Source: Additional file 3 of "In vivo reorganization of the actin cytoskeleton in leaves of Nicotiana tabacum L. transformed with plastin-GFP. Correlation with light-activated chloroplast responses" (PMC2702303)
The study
The authors made a stable transgenic tobacco line (Nicotiana tabacum cv. Samsun) expressing plastin-GFP, which labels filamentous actin. They image actin in living leaf cells by confocal microscopy under weak or strong, blue or red light, and with drugs or ions affecting calcium or phosphoinositide signalling, and measure chloroplast movements photometrically in parallel.

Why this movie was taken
It is one of several time series of actin in living cells under strong blue light (10 W m-2 in this study). The cell lies next to a vascular bundle. No drug or ion treatment is mentioned. Green is plastin-GFP; red is chloroplast autofluorescence; overlap looks orange to yellow. There is one panel, with 6 frames taken every 2 min, so about 10 min in all. No clock or scale bar is visible in the frames supplied. When irradiation began relative to the first frame, and whether each frame is a single section or a projection, is not stated.

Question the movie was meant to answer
What do the actin strands in a living leaf cell do over minutes under strong blue light?

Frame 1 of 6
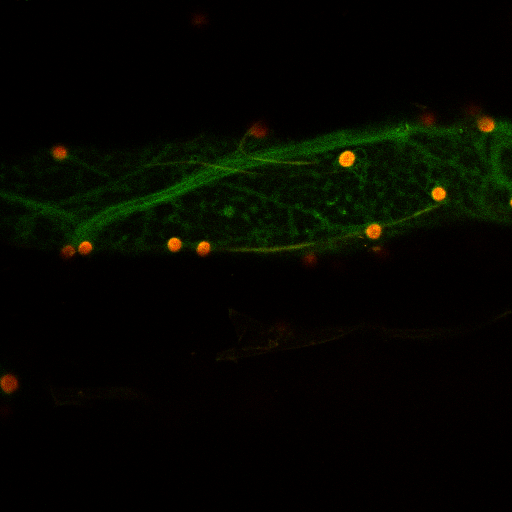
This elongated leaf cell beside the vascular bundle carries much of its actin in a thick cable running obliquely along its length. The cable is resolved into several near-parallel strands, so it is a bundle of bundles. It flares onto the long edge at a pair of touching chloroplasts, where a second strand from the cell's end joins it in a V, so this spot probably anchors both. Finer strands branch across the cell, and between them plastin-GFP shows a faint mesh, probably filaments plus unbound reporter in the thin cytoplasm pressed between vacuole and wall. Plastin (fimbrin) cross-links actin, so bundles stand out over single filaments.

In plant cells generally, myosins haul organelles along such cables, while actin also positions and anchors chloroplasts. Strong blue light, sensed mainly by phototropin 2 in Arabidopsis, sends mesophyll chloroplasts to the side walls. The experiment asks whether the strands themselves are rebuilt, shifted or left intact meanwhile.

At this point the network is intact and strongly bundled. The few chloroplasts, shown by their autofluorescence, sit mostly near the cell's long edges, several close to strands. One frame cannot say whether light put them there, since the start of irradiation is unknown. A few thin strands, including one along the edge between chloroplasts, give nearly as much signal in the autofluorescence channel as in the GFP channel, while the main cable barely registers there. Wall autofluorescence may therefore contribute, and I would not yet call them actin.

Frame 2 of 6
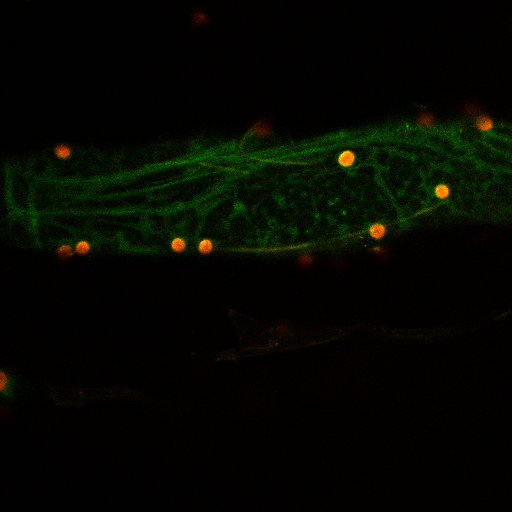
The cell has rebuilt its actin layout within two minutes while keeping its actin bundled. Where one thick oblique cable ran down to the paired chloroplasts at the long edge, several thinner plastin-GFP strands now fan out along the cell, with cross-strands at one end and new branches toward the other. The cable has probably loosened into its component bundles, which slid sideways and rejoined. In other plant cells, myosin-driven sliding, severing, regrowth and zippering remodel bundles this fast, but two-minute sampling cannot separate them. A small focus shift could add to the change, though the chloroplasts remain similarly sharp.

These chloroplasts moved by less than their own diameter, even the pair where the cable ended, so they were not carried along with it and are probably held by other contacts. Without a dark control, the remodelling cannot be credited to blue light. The thin dual-channel strands largely stayed put, strengthening the case that they are not dynamic actin.

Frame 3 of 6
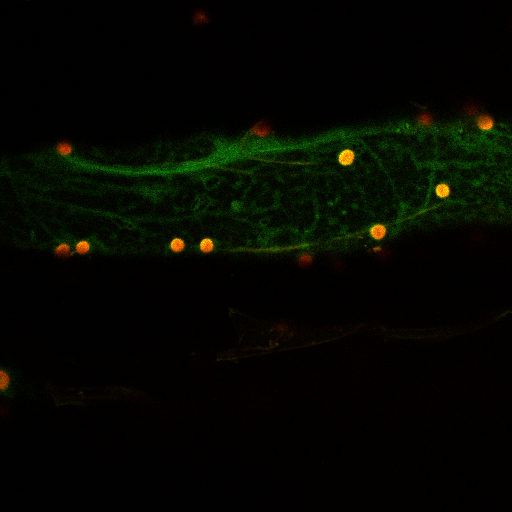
The actin has gathered back into a cable, so the loosening seen two minutes earlier was not the start of a progressive breakdown. The fanned strands on one side of the cell have given way to one thick, curved plastin-GFP bundle. It runs from a broad junction at the long edge to beside an edge chloroplast, a different course from the first cable. Neighbouring strands probably slid together and zippered, with cross-linkers such as plastin able to hold them. The cross-strands at that end are no longer distinct and may have been drawn in, disassembled or left the focal plane. Away from the cable, thin strands, a fine mesh and a few small rings remain, and a new cross-strand appears near chloroplasts at the other end.

The chloroplasts again barely moved, including the one at the cable's end, so large-scale bundle rearrangement can proceed without relocating them. The stationary dual-channel strands make a large focus shift unlikely.

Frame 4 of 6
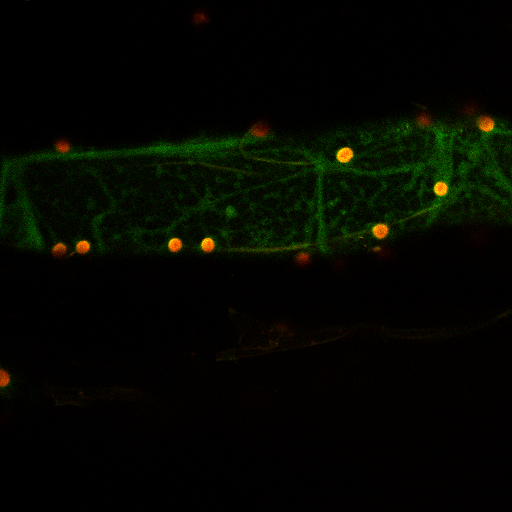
The cell has rebuilt its actin again, shifting part of it from lengthwise to crosswise while the bundles persist. The curved cable now lies almost straight along the long edge, as if it slid sideways or was pulled taut, and its continuation beyond the mid-edge chloroplast is largely gone. A new strand spans the cell's width from a branched junction, and broad plastin-GFP strands cross near both ends, flaring where they meet the long edge. Straight strands with flared ends suggest tension, probably in bundles carried within cytoplasmic strands along or through the vacuole; the broad, diffuse signal may therefore include unbound reporter in cytoplasm. Sliding of existing bundles and new assembly remain indistinguishable at this sampling.

Cross-strands have returned at the end where they faded earlier, which favours continual turnover over progressive loss. Chloroplasts again shifted by less than a diameter, even beside the new strands, and the dual-channel strands held their places, so refocusing alone is unlikely to explain the new layout.

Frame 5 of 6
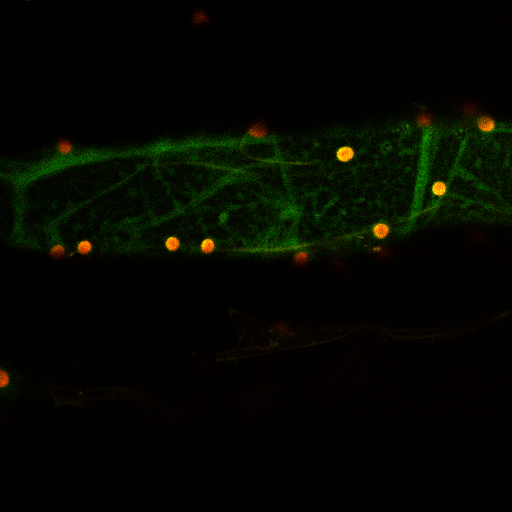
The cell keeps relocating its bundles without losing them. Near one end, the broad paired cross-strand has been replaced by one thick, straight plastin-GFP strand rather more than a chloroplast diameter nearer mid-cell and a thinner one on the other side, as if the pair separated and part of it condensed, though replacement by new bundles is possible. The mid-cell cross-strand and the lengthwise strand from its junction are gone. A slanting strand with a diffuse knot now lies nearby, perhaps the same strand displaced, perhaps a new one. At the opposite end, two strands have given way to a Y-shaped junction, and the edge cable now bends inward from the long edge to meet it. That geometry fits strands under tension that slide and fuse, as transvacuolar strands do in other plant cells. Further along, the cable still follows the edge but now gives off a thin oblique branch, and a broader oblique strand crosses below it.

The chloroplast that lay against the paired strand stayed put, by about a tenth of its diameter, as the thick strand left it. Its position therefore does not depend on that one bundle. The thinner strand still reaches this chloroplast, however, so it has not lost every connection to bundled actin, and finer actin around it could also anchor it.

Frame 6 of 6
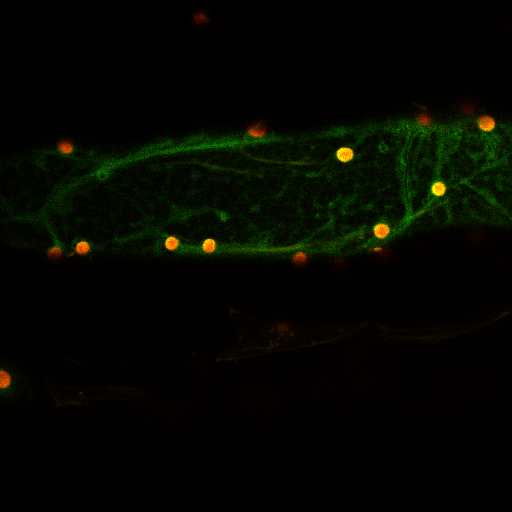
The cell draws actin onto one long edge, pulls a cable off the other, and ends the series still bundled. The mid-cell slanting strand and its knot are gone, as are the oblique strands near the edge cable. Plastin-GFP has strengthened along the opposite edge, past several chloroplasts, perhaps because strands slid there and merged, though new assembly would look similar. The persistent cable is narrower and brighter along its mid-cell stretch. Its end has left the long edge and now curves across the cell, with the Y-junction carried almost three chloroplast diameters inward, as expected if strand tension there became unbalanced. A plastin-GFP-rimmed ring now sits on this cable, perhaps an organelle or a fold of vacuole wrapped in cytoplasm. The thick cross-strand has moved further toward mid-cell and become a wider, fainter band split lengthwise by a narrow dark gap, converging on the strengthened edge. Its component bundles are probably separating, or cytoplasm flanks a fold of vacuole.

The chloroplasts again barely moved in this interval. A faint plastin-GFP rim borders a few, compatible with fine anchoring actin or just surrounding cytoplasm. The focal plane has probably shifted slightly, since a fixed wall strand dimmed while several blurred edge chloroplasts sharpened, so some fine strands may be out of view rather than lost. Across about ten minutes of strong light, bundles are repeatedly repositioned without progressive breakdown. Most chloroplasts end within about half a diameter of where they began, but one of the initially touching pair has crept about a diameter along the edge, away from its partner. Without a dark control, this could be ordinary actin dynamics rather than a light response.

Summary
This leaf cell keeps its actin bundled but continually changes where the bundles lie. In plant cells generally, myosins haul organelles along such bundles, and cross-linkers such as plastin hold the filaments together. At 0 min, much of the plastin-GFP marked one oblique cable made of near-parallel strands. By 2 min, thinner strands fanned out along the cell, and by 4 min a thick, curved cable had formed on a new course. At 6 min, the cable lay along one long edge and straight strands crossed the cell. Between 6 and 8 min, one cross-strand vanished mid-cell while others moved, merged or were replaced. By 10 min, actin had strengthened along the opposite edge, the end of the first edge's cable had swung inward across the cell, and a thick cross-strand had widened and split. Sliding, zippering, severing and regrowth could all contribute; all but sliding are documented for plant bundles in a review (PMC3426786). Chloroplasts in the cell moved by less than about a third of a diameter per two-minute step, far less than the bundles. Most ended within about half a diameter of their starting points, but one at the long edge crept about a full diameter away from its partner.

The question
The movie answers this partly. Over about ten minutes of strong blue light, the strands stay bundled but change position, branching and thickness at every two-minute step, without progressive loss. The clearest evidence is the loosening from frame 1 to 2, the regathering in frame 3, and the turn from mainly lengthwise to partly crosswise strands from frame 3 to 4. Two other recordings from the paper, of mesophyll cells, also show wide strands rearranging at two-minute sampling, so this cell is not unique. The movie cannot show that light causes this: it covers one cell, has no dark or weak-light control, and the start of irradiation is unknown. Two-minute sampling cannot separate sliding from new assembly. A slow, small focus drift is likely, because a fixed wall strand dims while blurred edge chloroplasts sharpen; it may hide or reveal fine strands but cannot alone produce the large rearrangements. The reporter is itself an actin cross-linker, so it may favour bundling, as other actin markers do at high expression in tobacco pollen tubes (PMC5540898).

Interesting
1. Chloroplasts largely held their places while thick bundles beside them left (frames 1 to 2 and 4 to 5), although in frame 5 a thinner strand still reached the chloroplast concerned. In Arabidopsis, short chloroplast-associated actin positions chloroplasts, and strong blue light first severs it, then rebuilds it at the future front (PMC4911103). Such actin, membrane contacts or a finished response could explain the stability. I am confident that chloroplasts moved far less than bundles, not of the cause. Image chloroplast-associated actin at higher resolution, with a latrunculin treatment and a dark-to-light switch.

2. Straight cross-strands with flared ends form, relocate and split (frames 4 to 6), and a Y-junction shifts by almost three chloroplast diameters in the last two minutes. They may be tensed bundles inside cytoplasmic strands through the vacuole. Moderately sure. Cut one with a laser and measure recoil, with a tonoplast marker to show the vacuole.

3. A small plastin-GFP-rich body remains near mid-cell in all the frames shown here, sometimes joined by strands (frames 2 and 6), and wanders by about its own width or less between frames. It could be an actin focus, an organelle with surrounding cytoplasm, or a reporter aggregate. Low confidence. Compare Lifeact and free GFP, add organelle markers, and test its turnover by photobleaching.

